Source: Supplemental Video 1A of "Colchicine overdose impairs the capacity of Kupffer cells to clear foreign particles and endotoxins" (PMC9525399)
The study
The authors use two-photon intravital microscopy of intact livers in anaesthetised mice to ask how colchicine, a drug that prevents microtubule formation, affects Kupffer cells, the resident macrophages of the liver, which sit on the blood side of the sinusoids (liver capillaries).

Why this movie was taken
It is the control recording, without colchicine, for comparison with treated mice. Kupffer cells are labelled red by an intravenously injected fluorescent anti-F4/80 antibody. Green is probably Rhodamine 123, which reports mitochondrial membrane potential; the paper lists this dye but does not state the colours for this movie. Hoechst was also listed as a DNA dye; what the white to pale blue spots are is not stated. Single panel; printed clock from 0 to 17 min, 52 frames (about 20 s apart if evenly spaced). Scale bar 50 µm.

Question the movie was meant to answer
What do Kupffer cells look like in the living liver without colchicine, and does their shape or position change over time?

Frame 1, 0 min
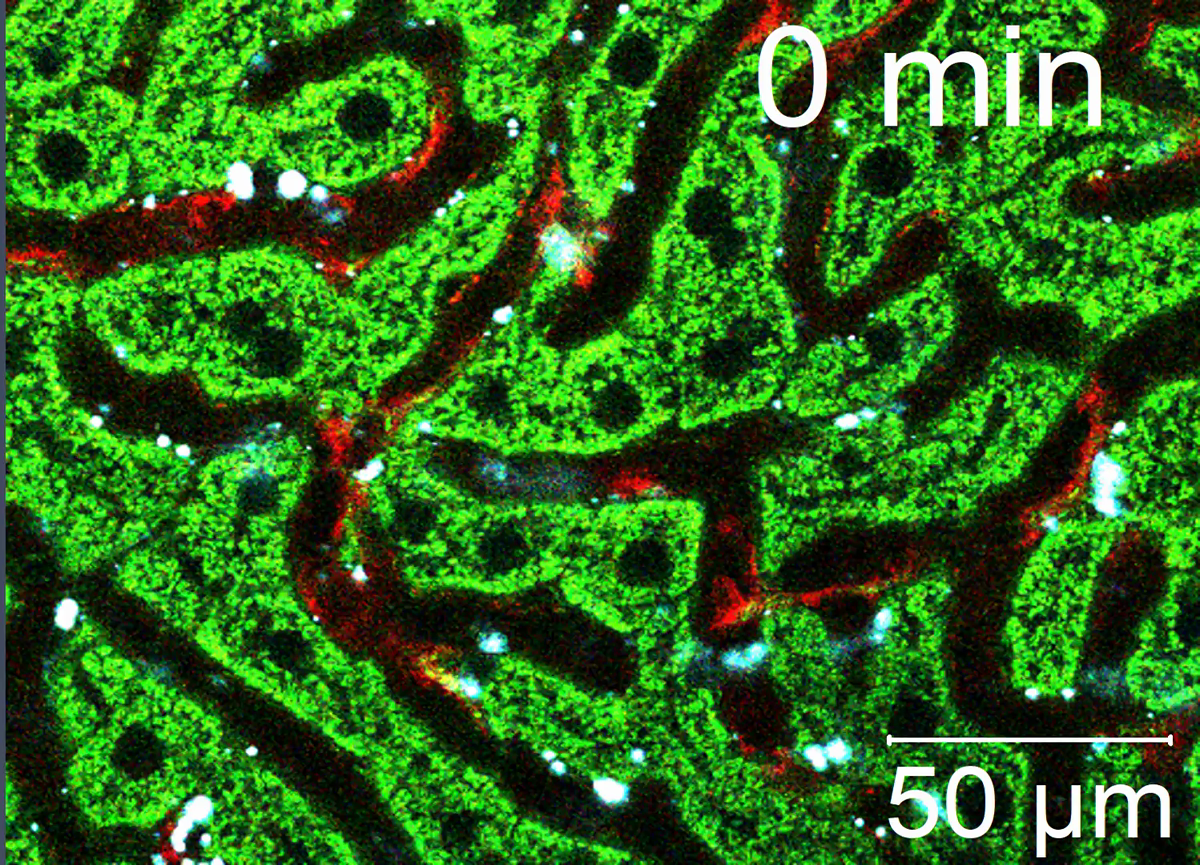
Hepatocytes here form branching plates, and blood runs between them through sinusoids lined by thin, fenestrated endothelium. The hepatocytes look energised: if the dye is Rhodamine 123, its dense granular signal reports polarised mitochondria packed through the cytoplasm. It spares the round nuclei, which appear in pairs in some cells, as is common in liver.

The F4/80-labelled Kupffer cells lie along the sinusoid walls and at branch points, some as flattened strips and others with thicker bodies and tapering extensions that reach into or across the lumen. This placement lets resident macrophages sample passing blood and capture particles, and an injected antibody reaches them directly. Because the optical section is thin, separate labelled patches may belong to one cell.

The compact bright droplets hug the sinusoid borders, while hepatocyte nuclei stay dark, so most are probably not Hoechst-stained nuclei. Autofluorescent vitamin A droplets in stellate cells, which sit just behind the endothelium, are a plausible guess.

In macrophages generally, microtubules help sustain elongated shape and carry vesicles, while actin drives protrusion. With no colchicine here, this recording sets the baseline: how much Kupffer cells reshape or move when microtubules can assemble normally. A single frame shows spread, wall-associated cells but cannot yet tell whether they are stationary.

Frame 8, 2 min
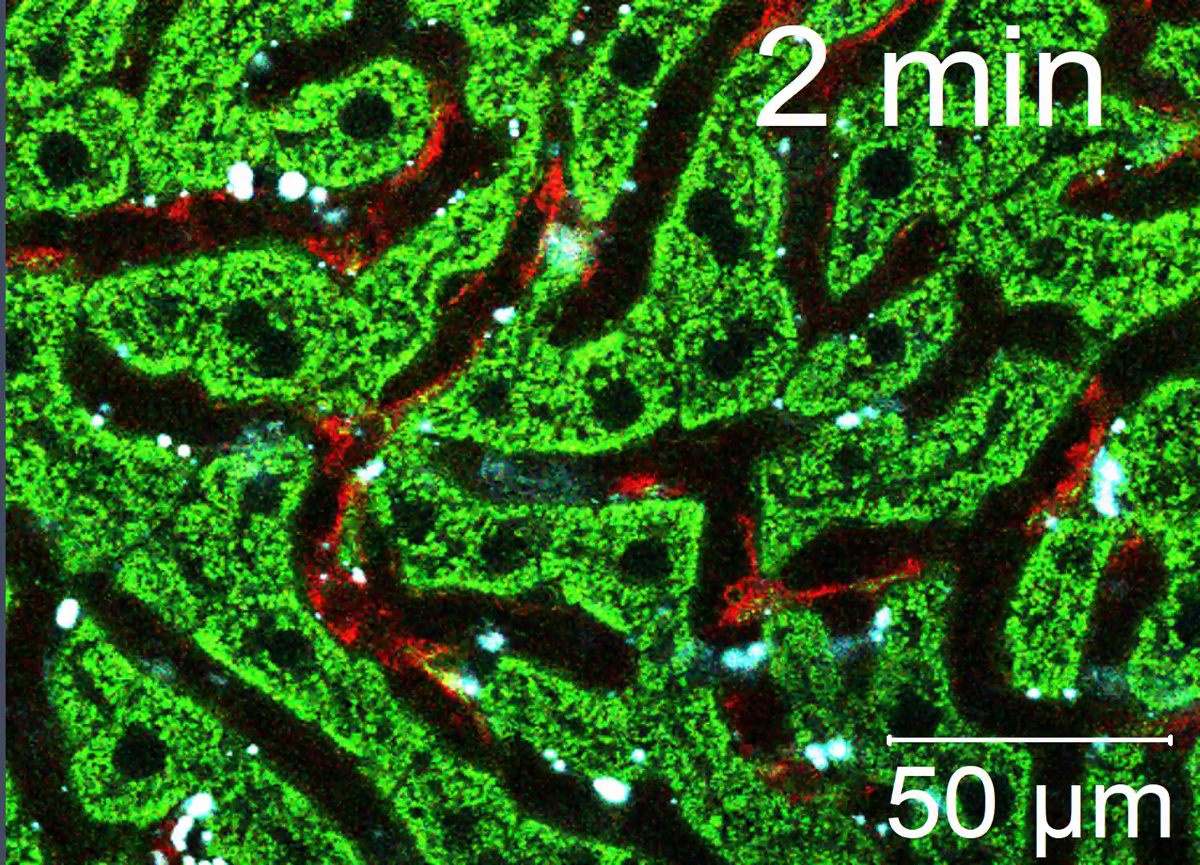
The Kupffer cells stay anchored while remodelling their surfaces locally. Each labelled body keeps its sinusoid wall or branch point, and the hepatocyte nuclei and bright droplets beside them hold still, so the changes are not simply the tissue sliding sideways.

The clearest change is in the cell at the corner where a narrow sinusoid meets its side branch. A thin F4/80-labelled sheet arches into the lumen at 1 min and closes within about 20 s into a ring roughly 4 µm across. By 2 min the ring has narrowed to about 3.5 µm and shifted some 1.5 µm toward the cell body, while the long process still runs along the side branch. F4/80 is a surface protein, so the ring is probably membrane folded around unlabelled space. Narrowing and inward movement suit a ruffle closing, as when macrophages form macropinosomes (PMC8355319), or a cup around an unlabelled particle, better than a focus shift. No uptake is visible.

Hepatocytes keep their granular dye signal, with no sign of lost mitochondrial polarisation. The droplets' immobility argues against free blood-borne particles and fits the stellate-cell guess without proving it.

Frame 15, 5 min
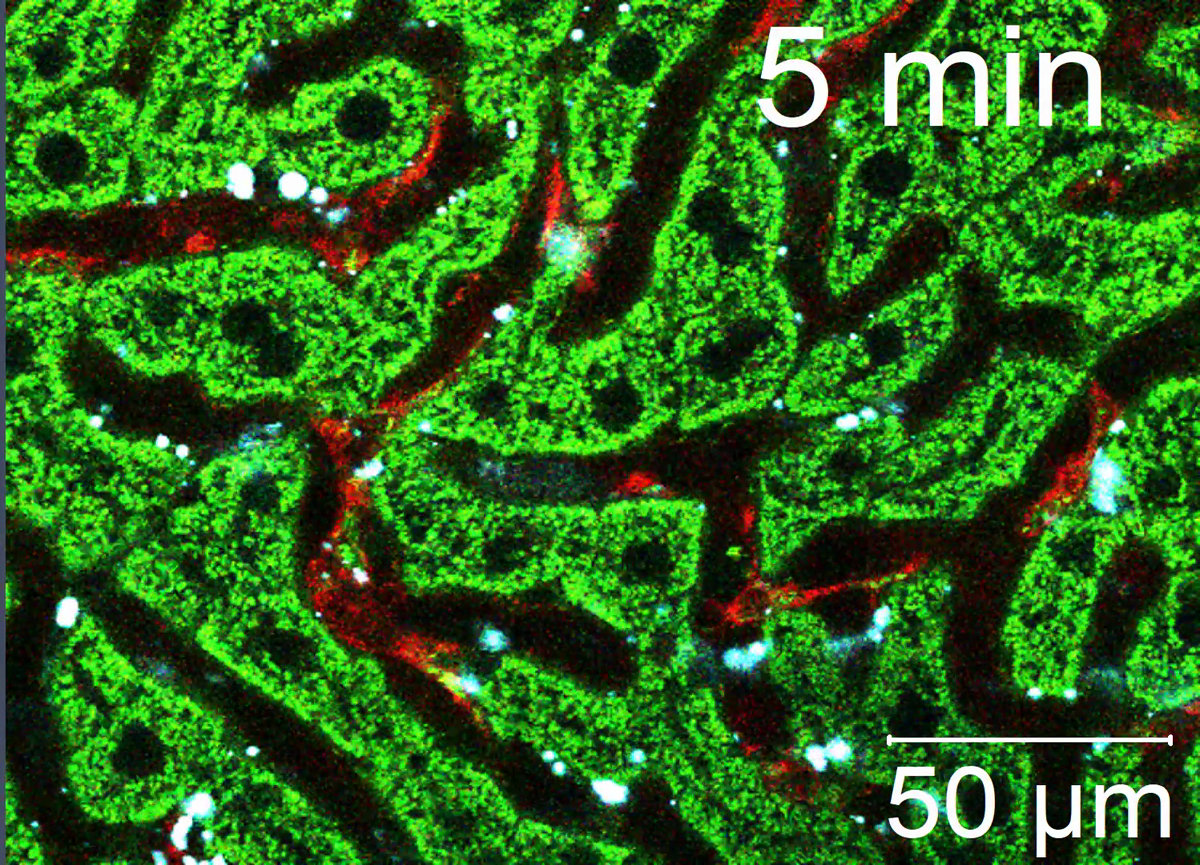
The corner Kupffer cell draws its ring inward and then shows a second, different outline. The ring moves on into the body and is lost between about 3.3 and 3.7 min, some 2.5 min after it began, as expected of a ruffle or vacuole being drawn in. From about 4 min the label instead surrounds an oval unlabelled core 5 to 6 µm across, nearer the wall and about 5 µm from where the ring formed. Dye-positive granules border it, so it is probably the nucleus-containing cell body coming into the thin optical section, not a new vacuole. The long process stays stretched along the side branch.

At the large sinusoid bend, the labelled body fills in from a patchy outline to a broader mass across part of the lumen, mostly by about 4 min. The cell by the bright body at the tip of the upper hepatocyte plate slims into a sharper taper on one side, while label strengthens on the other. Actin-driven spreading probably underlies these changes.

A small dye-positive cluster arrives by 3.3 min beside the corner cell's upward process and is still there at 5 min. It may be mitochondria in an unlabelled blood cell held there; no capture is visible. Hepatocytes and droplets keep their positions, so the baseline is local reshaping without migration.

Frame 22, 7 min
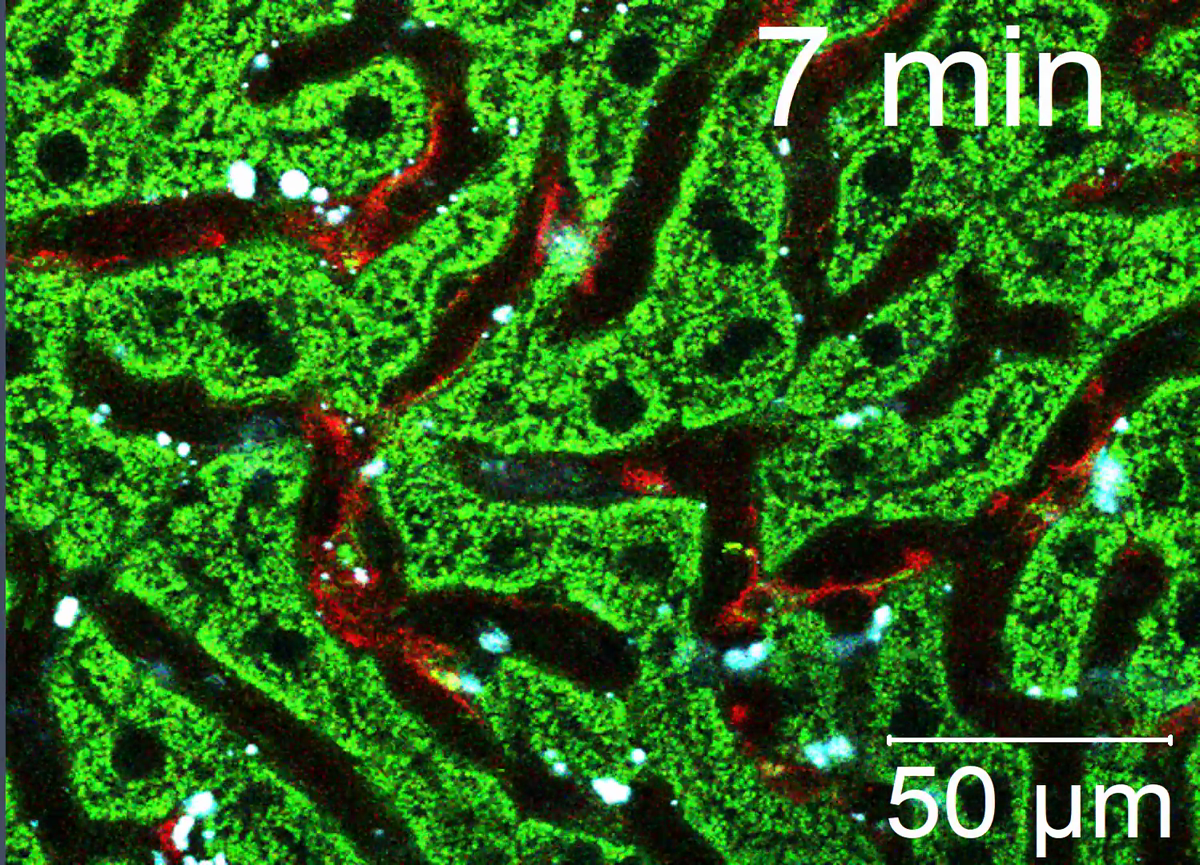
The Kupffer cells extend and redistribute processes while their bodies hold position. In the cell beside the large bright body farther along the corner cell's branch, the filled F4/80 patch opens within about 40 s into a rim around an oval unlabelled core roughly 6 µm long, which then holds through 7 min. Like the corner cell's lasting core, this is probably a nucleus-containing body entering the optical plane. The same cell reaches an arm to the next branch point by 6 min, and at 7 min a compact knob of label sits there, almost separate from it. Either the process is beaded or its link has left the plane.

At the large bend, the cell raises a curved lip about 4 µm wide into the lumen between 5 and 6 min and then withdraws it, as actin-driven ruffling would do. The filled mass afterwards opens into a mesh around a dye-positive speck and bright dots, which does not show that the cell has engulfed them.

The corner cell keeps its core and long process and gains a small swelling near the far end. The dye-positive cluster stays beside its upward process, and one speck now touches the tip, so whatever carries it is probably adhering rather than drifting. Hepatocytes keep their granular dye signal.

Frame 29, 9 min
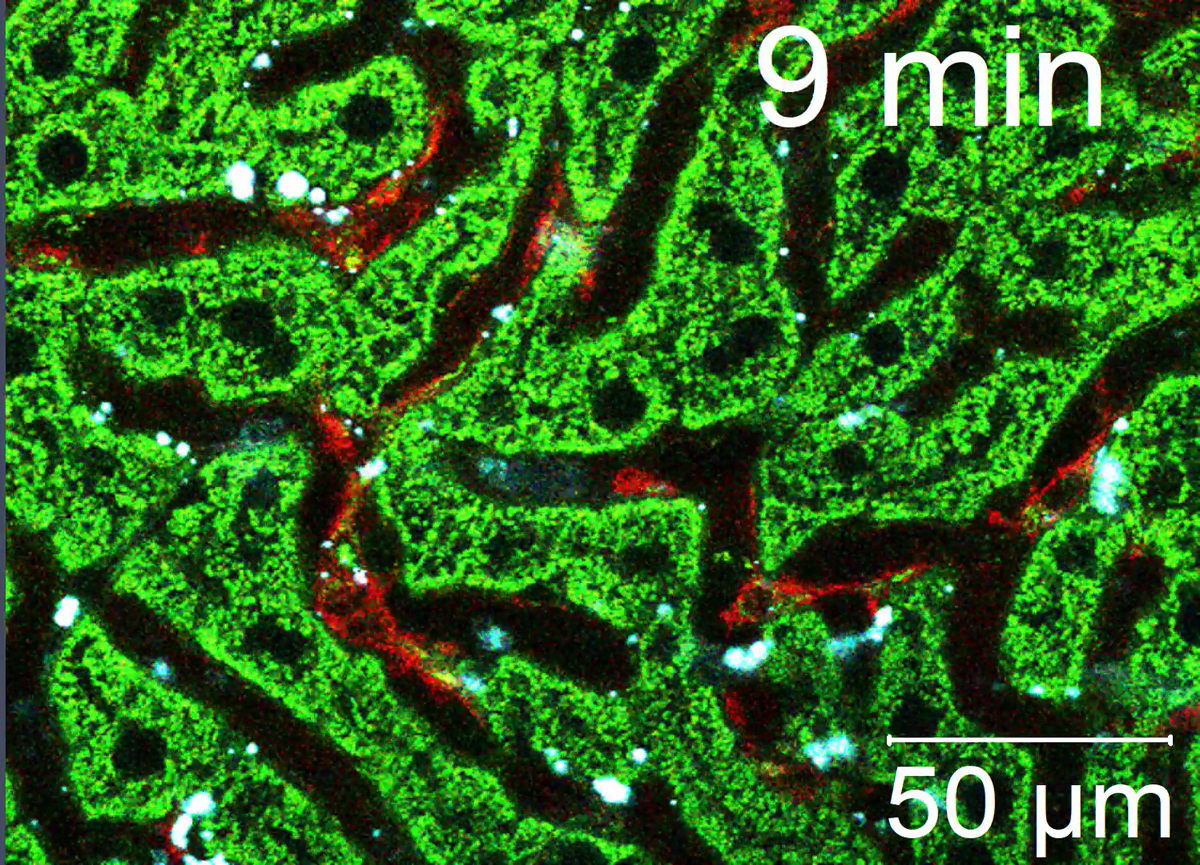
The Kupffer cells keep ruffling without leaving their posts. At the large bend, the cell briefly pushes a thin, angular sheet into the adjoining sinusoid around 7 to 8 min, then draws it back. From about 8.3 min its F4/80 label outlines rounded unlabelled spaces, while a slender strand still runs up the wall. Protrusion and retraction within about a minute suit actin-driven ruffling. The spaces could be large fluid-filled vacuoles formed as ruffles close, folds crossing the optical plane, or a section through the cell's interior beneath its labelled surface.

The corner cell's oval core stays outlined at the wall-side site it has held since about 4 min, still bordered by dye-positive granules. Such persistence fits a nucleus-containing cell body better than a repeated vacuole. Its long process persists, but the swelling near the far end no longer stands out.

The dye-positive cluster is still beside the corner cell's upward process, nearly 6 min after it arrived. It shifts by only a few micrometres and changes shape from bar to scattered specks, with one speck at the process tip. This suits mitochondria in a living leukocyte adhering next to the Kupffer cell; contact is visible, engulfment is not. A second dye-positive cluster strengthens at the far end of the upper-left sinusoid by 9 min.

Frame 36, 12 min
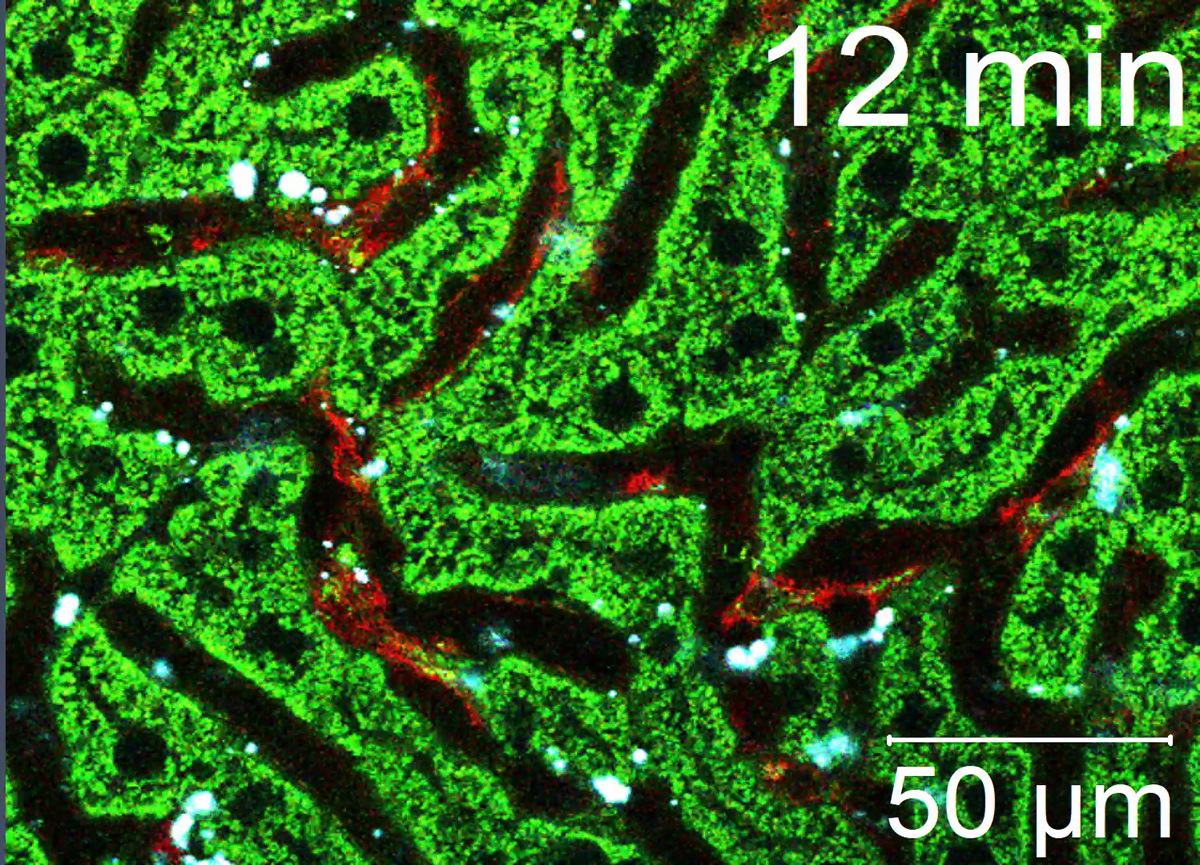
An unlabelled cell crawls through the upper-left sinusoid while the Kupffer cells around it stay in place. Its dye-positive cluster, bent into a C around a dark centre, travels about 15 µm between 10 and 11.7 min, or roughly 9 µm/min. Free flow would carry a cell away far faster, so this is probably a leukocyte crawling on the wall. Natural killer T cells patrol liver sinusoids by crawling (PMC7527534), but nothing here identifies the type. The other cluster remains beside the corner cell's upward process.

The Kupffer cells keep exchanging one shape for another. At the large bend, the hollows close by about 11 min into a fuller, finely meshed body in which dye-positive granules appear. The strand that ran up the wall is lost between this body and the label above, while the upper label lengthens along the wall. A process probably drew in there, unless it left the optical plane.

The corner cell sends a thin spike about 4 µm across the lumen toward the neighbouring bright droplets between 9.3 and 10.3 min and withdraws it, while its core and long process persist. Farther along the branch, the cell beside the large bright body bows a faint fold into the lumen around 10 min, then lies closer to the wall. Hepatocytes retain their granular signal.

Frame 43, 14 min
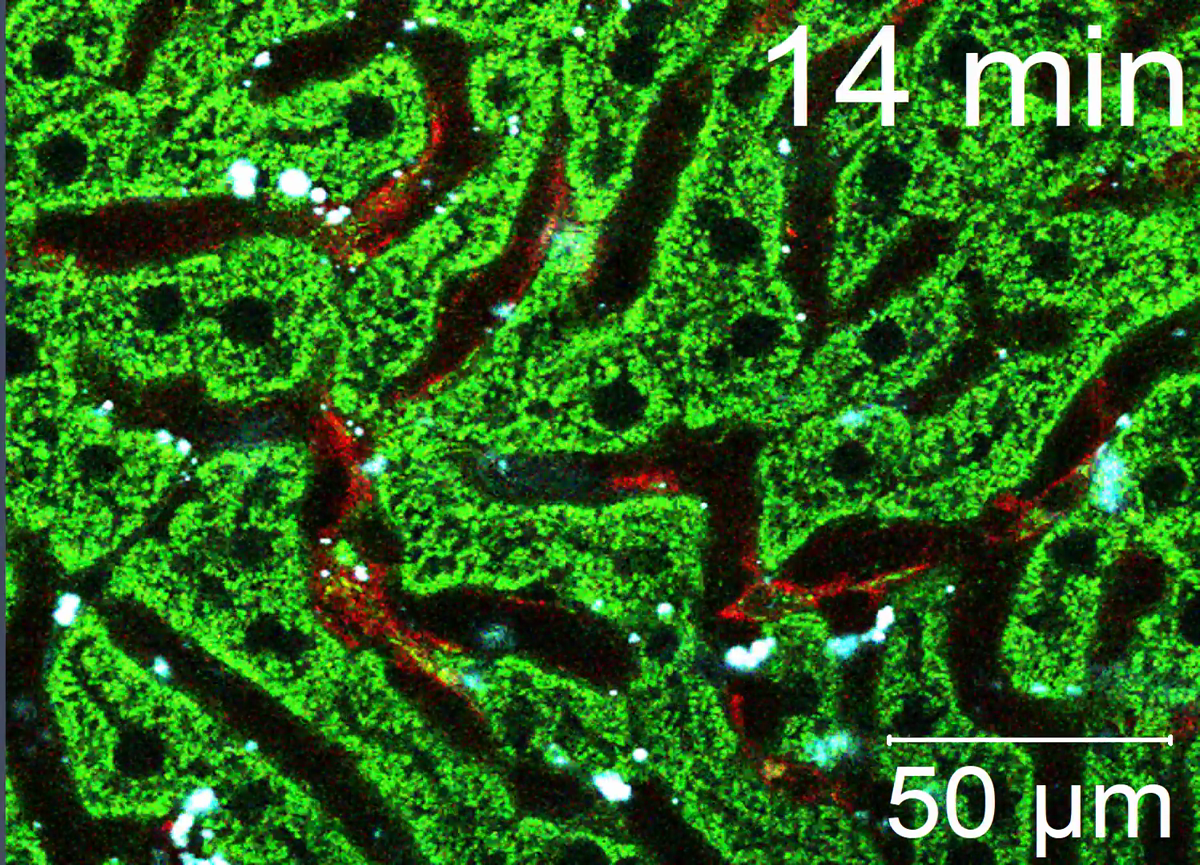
Both visiting cells leave view while the Kupffer cells remain. The cluster beside the corner cell's upward process disappears between 12 and 12.3 min, after nearly 9 min there. The crawling cell in the upper-left sinusoid moves on another 11 µm or so by 13 min, at about 8 µm/min, toward the branch point where a Kupffer cell sits. It fades by about 13.5 min where the lumen itself closes over, so it probably crawled out of the optical plane; no capture is visible.

Above the large bend, the narrow, kinked F4/80 strand broadens from about 13 min into a sheet reaching back toward the lower body, by 14 min partly refilling the stretch where label was lost. Renewed spreading or membrane re-entering the plane could do this. The dark, faintly dye-positive oval in that gap, about 5 by 8 µm, has lain against the hepatocyte plate since about 5 min, so it may be a wall cell's nucleus or a stalled blood cell.

In the blunt-ended sinusoid, a labelled patch lengthens along the lower wall from about 8 to 15 µm at 13 min and is still about 12 µm long at 14 min. The corner cell stretches a pointed edge into the lumen from 12.3 min, with its long process now flatter along the branch. The hepatocytes' granular signal is unchanged.

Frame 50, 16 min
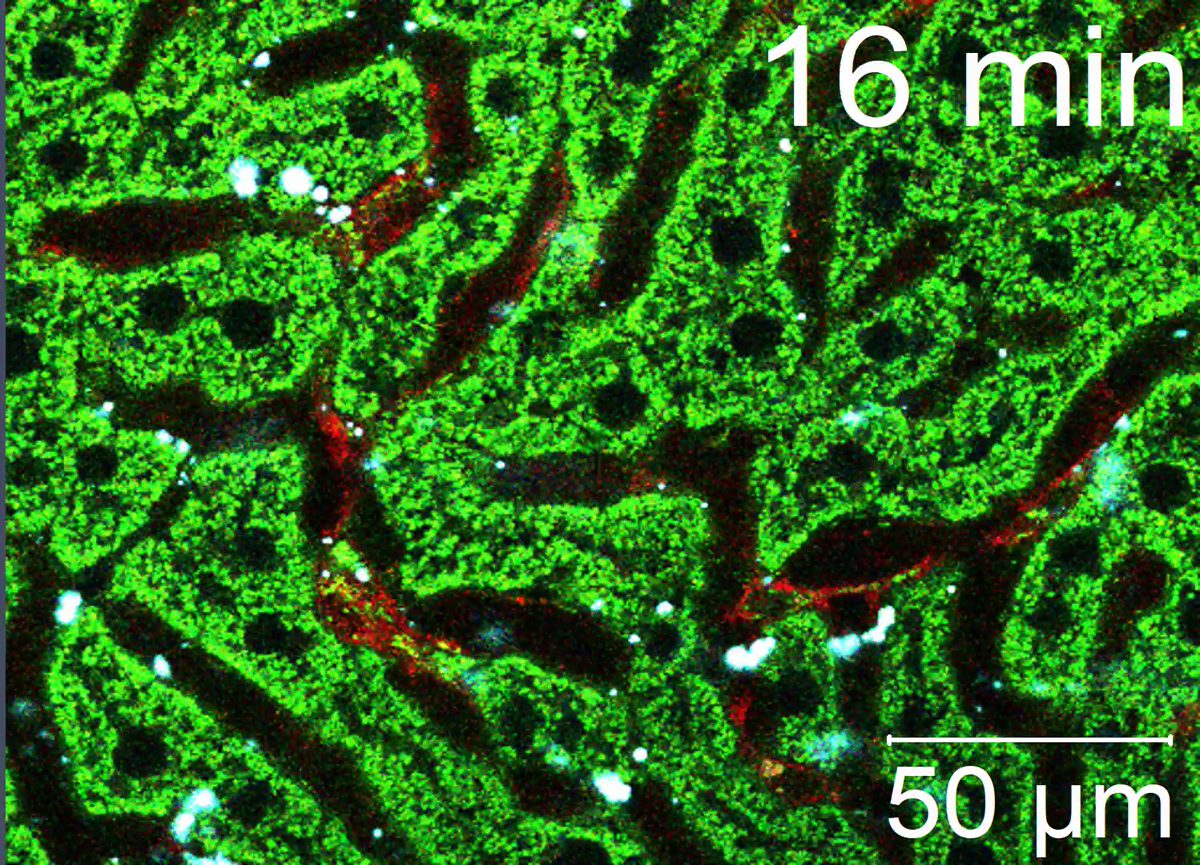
The Kupffer cells mostly lose label from their processes over this interval, again without leaving their posts. In the blunt-ended sinusoid, the F4/80 patch that had lengthened along the lower wall shrinks to a remnant by about 15 min and is nearly gone at 16 min. Above the large bend, the broadened sheet narrows to a slim strand hugging the wall, and the lower body loses much of its trailing tail while keeping its meshed centre, where dye-positive granules become more numerous. The cell beside the large bright body on the corner cell's branch flattens its bulge at the branch point into a smoother strip.

Actin-driven retraction could underlie these changes, but the hepatocyte pattern keeps changing steadily and several nuclei change size or fade in or out of view. A slow depth shift therefore probably contributes to the losses, and it may also have brought the granules into the plane; they could be the Kupffer cell's own mitochondria. The corner cell's long process, clear throughout, is better evidence of stable anchorage. The hepatocytes' granular signal persists.

